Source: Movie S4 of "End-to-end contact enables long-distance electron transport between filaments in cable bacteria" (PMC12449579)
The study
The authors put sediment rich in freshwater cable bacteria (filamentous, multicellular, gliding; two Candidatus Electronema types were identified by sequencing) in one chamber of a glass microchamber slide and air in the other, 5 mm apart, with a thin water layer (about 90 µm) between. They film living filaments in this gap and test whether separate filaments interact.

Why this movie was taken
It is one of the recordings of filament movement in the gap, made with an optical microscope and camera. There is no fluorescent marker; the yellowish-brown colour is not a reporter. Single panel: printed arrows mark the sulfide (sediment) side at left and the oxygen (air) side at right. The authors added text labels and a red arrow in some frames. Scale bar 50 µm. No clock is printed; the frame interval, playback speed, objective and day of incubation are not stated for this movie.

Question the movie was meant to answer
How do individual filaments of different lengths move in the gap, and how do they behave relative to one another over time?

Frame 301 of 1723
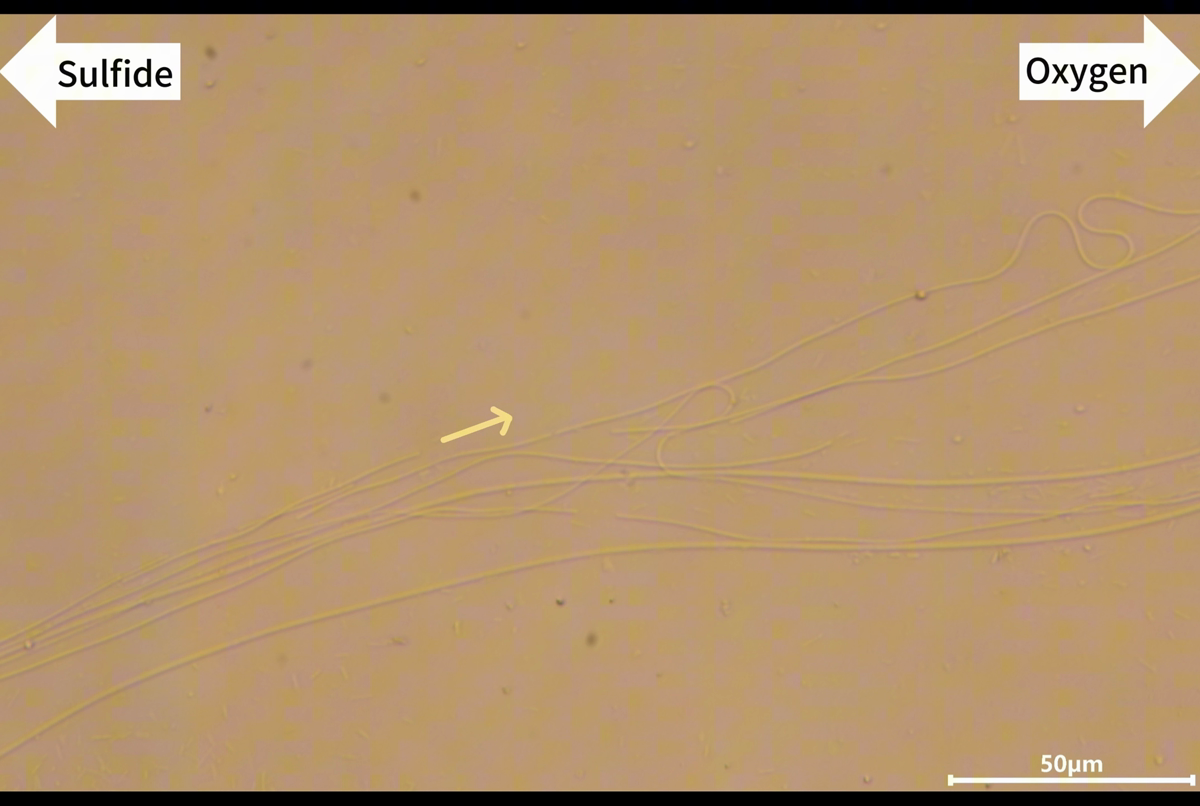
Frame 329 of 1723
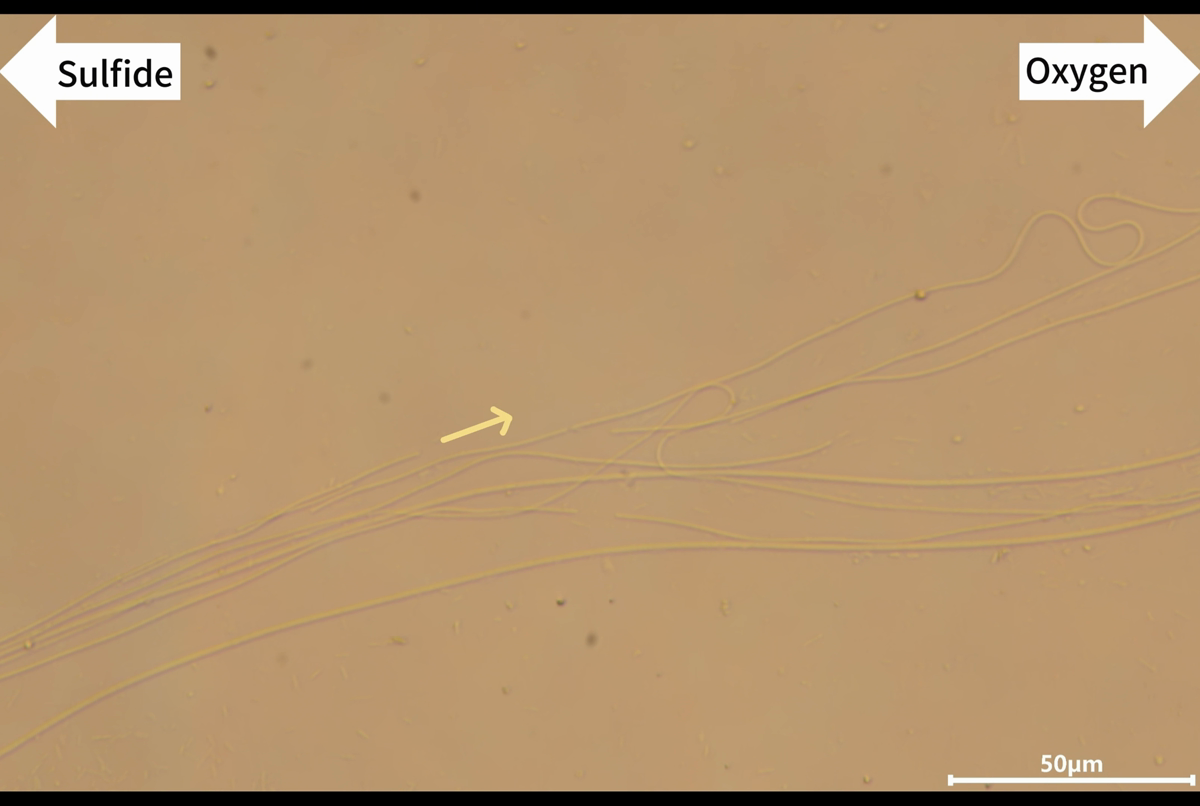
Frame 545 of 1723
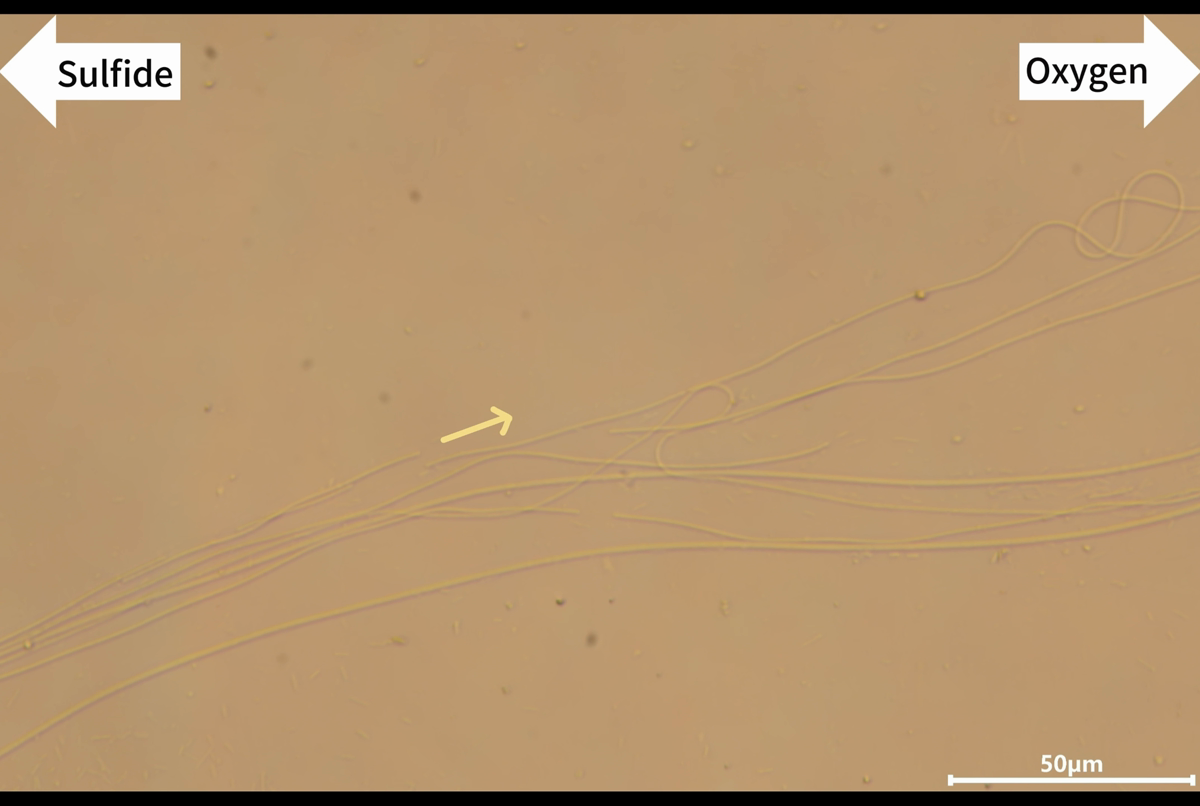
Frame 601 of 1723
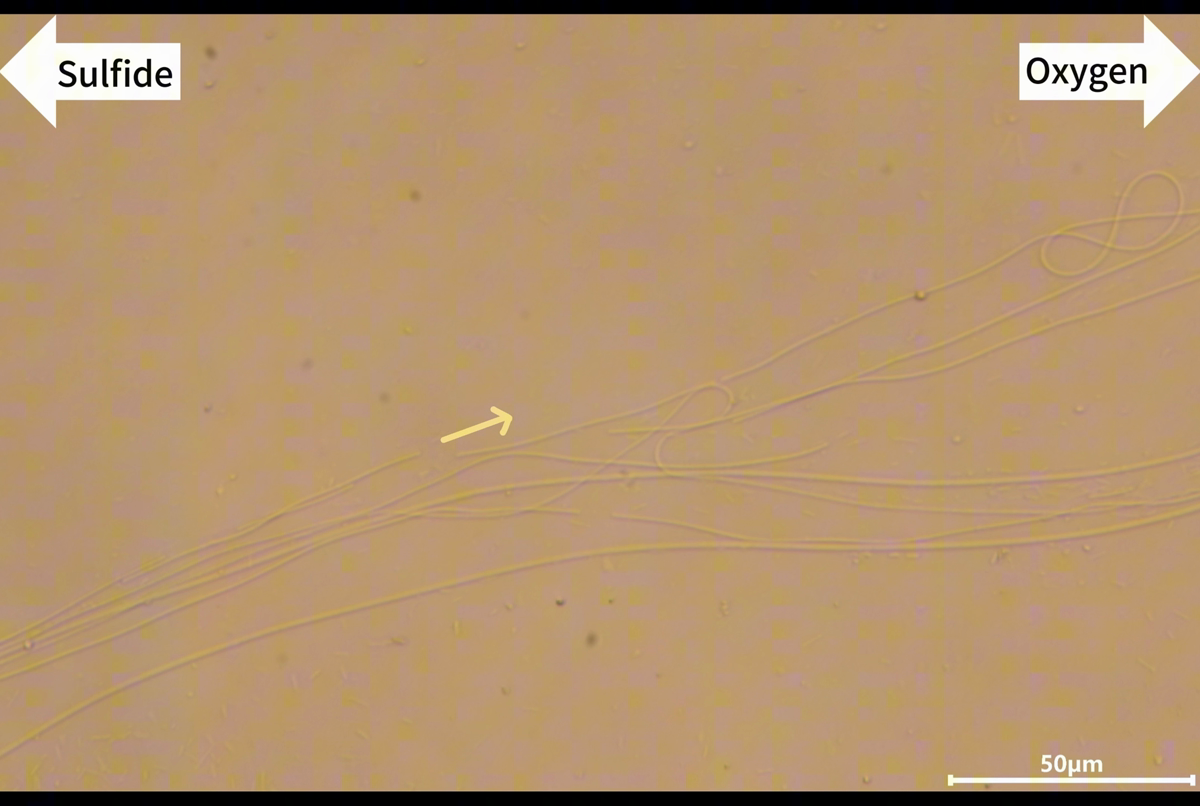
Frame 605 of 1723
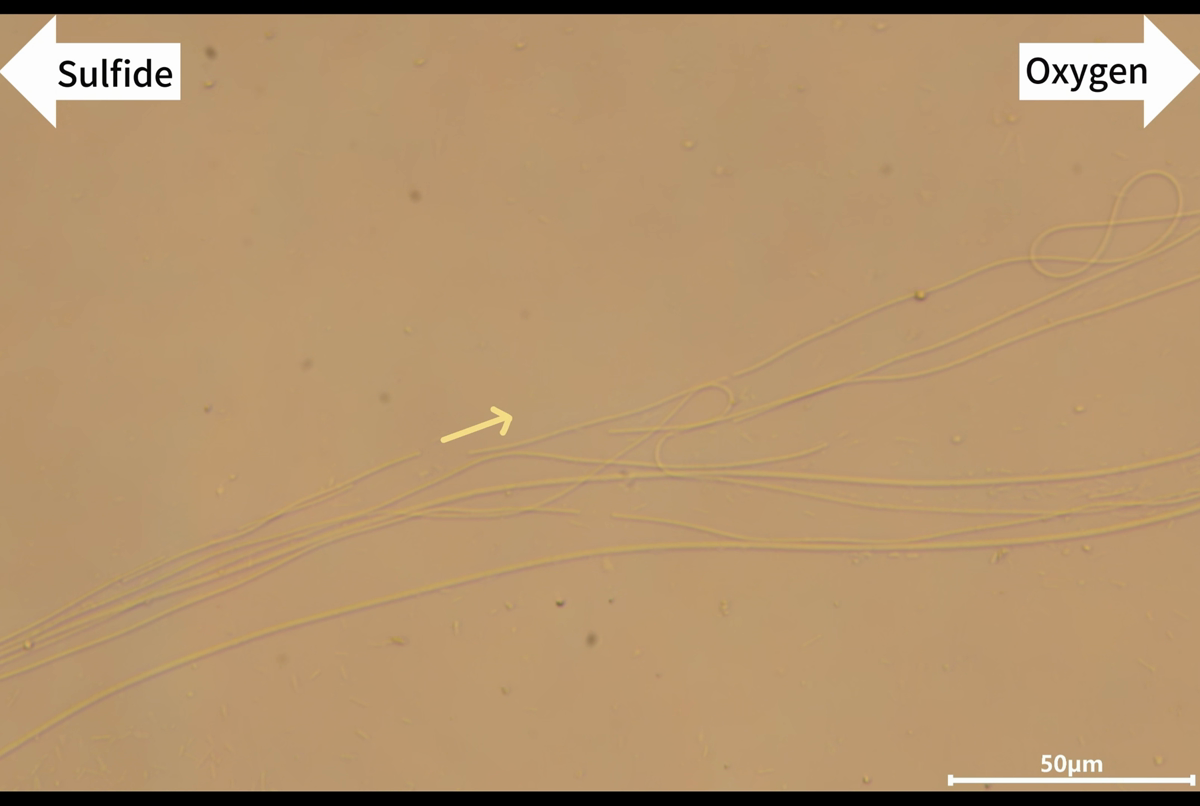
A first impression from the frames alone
A short filament pushes a still partner by its end, twice. Seen: the partner's end stays still until the tips are within about a micrometre, then moves about 60 µm with the short filament and feeds length into its coil. After separation it lies still for hundreds of frames. It moves again (about 8 µm by the last frame) only after the gap closes a second time, and it does not move while the gap is 3–4 µm. Inference: a small filament can reposition and bend part of a much longer one, so mechanical pushing would be a real filament–filament interaction. Contact-stimulated gliding of the partner is the main alternative.

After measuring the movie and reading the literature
Short cable bacterium seems to push a longer one
In one pair of cable bacteria, a 55 µm filament glided twice into the end of a resting, longer filament and each time slowed to about half its speed or less while that end moved (63 µm, then at least 8 µm), which looks like pushing but could still be the longer one's own response to touch.

Cable bacteria are long gliding filaments. The paper shows this movie as two filaments that meet, part and meet again, in support of electron relay. The movie also shows that the first meeting moves the long filament's end a long way. The cause cannot be settled here: septa are not resolved and no inert pusher was tried.

The observation holds in 2 of 2 contacts of one pair. The long partner's end is at rest for about 260 frames while the short filament approaches at about 1.3-1.4 px/frame. When the tips come within about a micrometre (265-275), the partner starts to move, and a narrow notch marks the joint as it goes from about 104 to 421 px along one path, about 63 µm. After a stall at 787-814 the joint backs up about 1 µm and breaks. The partner's end then stays put for about 800 frames, including while the gap is 3-4 µm. It moves again after the second contact, about 8 µm before the movie ends, and the coil moves too once label-affected samples are left out.

Two measurements go beyond the first reader. The short filament slows to about 0.57 px/frame at contact, later 0.78 then 0.43, returns to 1.46 when free, and slows again to 0.67 in contact two. And the length pushed in stays nearby: the coil contour grows about 266 px by frame 640 against about 226 px supplied.

Inference: the short filament pushes and the partner enlarges an existing bend (about 70%). The main rival, that touch makes the partner's near cells glide (about 21%), fits the onset and even the slowing, but less well the stop at separation.

Against the reading: simple drag sharing does not explain the stall or contact two; a brightness step falls at frame 787, as the stall begins; the coil gained about 40 px more than was supplied; small coil changes around 1006-1081 are unexplained. In S3 a partner reverses on contact but also moves alone, and in S2 the joined ends drift toward sulfide. So no other movie shows a clean push, and no general rule follows.

The paper reports contact, separation and re-contact, not displacement or loading. Fig. 4 and Fig. 6 do not show it; Fig. S7 could not be opened. The 'first contact' label begins about 410 frames after the tips meet. Self-buckling of gliding filaments against obstacles is known in cyanobacteria. One filament displacing another end-on in cable bacteria was not found, making this a new case of a known kind.

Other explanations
Contact-stimulated gliding of the partner, about 21%. For: immediate onset; a slower active partner would also hold the short filament back; partners in S2 and S3 move on their own. Against: in S4 the partner's end is at rest whenever it is not in contact, it stops at separation, and length piles up in the loop instead of being carried toward oxygen. Gliding of only the near cells is not excluded.
Both responding to a shared chemical change, about 4%. Against: two onsets at gap closure and none at a gap of 3-4 µm.
Partner pulled from its oxygen end, about 3%. Against: the loop would straighten; it grows. For: some length did seem to enter from off-screen, though inward, not outward.
Artefact (drift, altered playback, splice), about 2%. Against: background and fixed particle stay put, and the roughly 15-frame hold is the same in and out of contact. Flashes at 301, 601, 901, 1201 and 1501 miss both onsets. No independent clock rules out uneven sampling, but it would have to coincide with contact twice.

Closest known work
PMC12449579 (source, opened): same event as contact and separation; the push is not described. Nearest on mechanism, PMC11178357 (opened, passages): gliding filamentous cyanobacteria hit fixed V-shaped obstacles and self-buckle; same propulsion against load, but there the pusher buckles and the obstacle is not a filament. PMC12286601 (opened, passages): cyanobacterial filaments buckle and form plectonemes; pushing is between cells of one filament. PMC11337825 (opened, passages): cable bacteria move to and retract from electrodes; no filament pushing. Bjerg 2016 on cable bacteria motility was seen only as a reference and not opened. What is left as new: apparent end-on displacement and looping of a resting filament by a shorter one, with slowing of the pusher; not returned by searches, which cover titles and abstracts only.

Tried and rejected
A simple threshold on gap width before contact failed because faint tips fell below it; raw profiles were used. Automatic propagation of the coil trace lost the loop, so its values in a check are discarded; only traces at frames 2, 250 and 640 are used (the 655 trace cuts a corner). The coil jump at 1651-1666 was first taken at face value; it is partly a label and is now replaced by later samples. The short filament shortening under load: rejected, length stays near 271 px. Large elastic recoil of the coil: rejected, only about 1 µm back. Pushing as a general rule: rejected, S2 goes the other way. The 16 s could not be tied to frames because playback rate is not given.

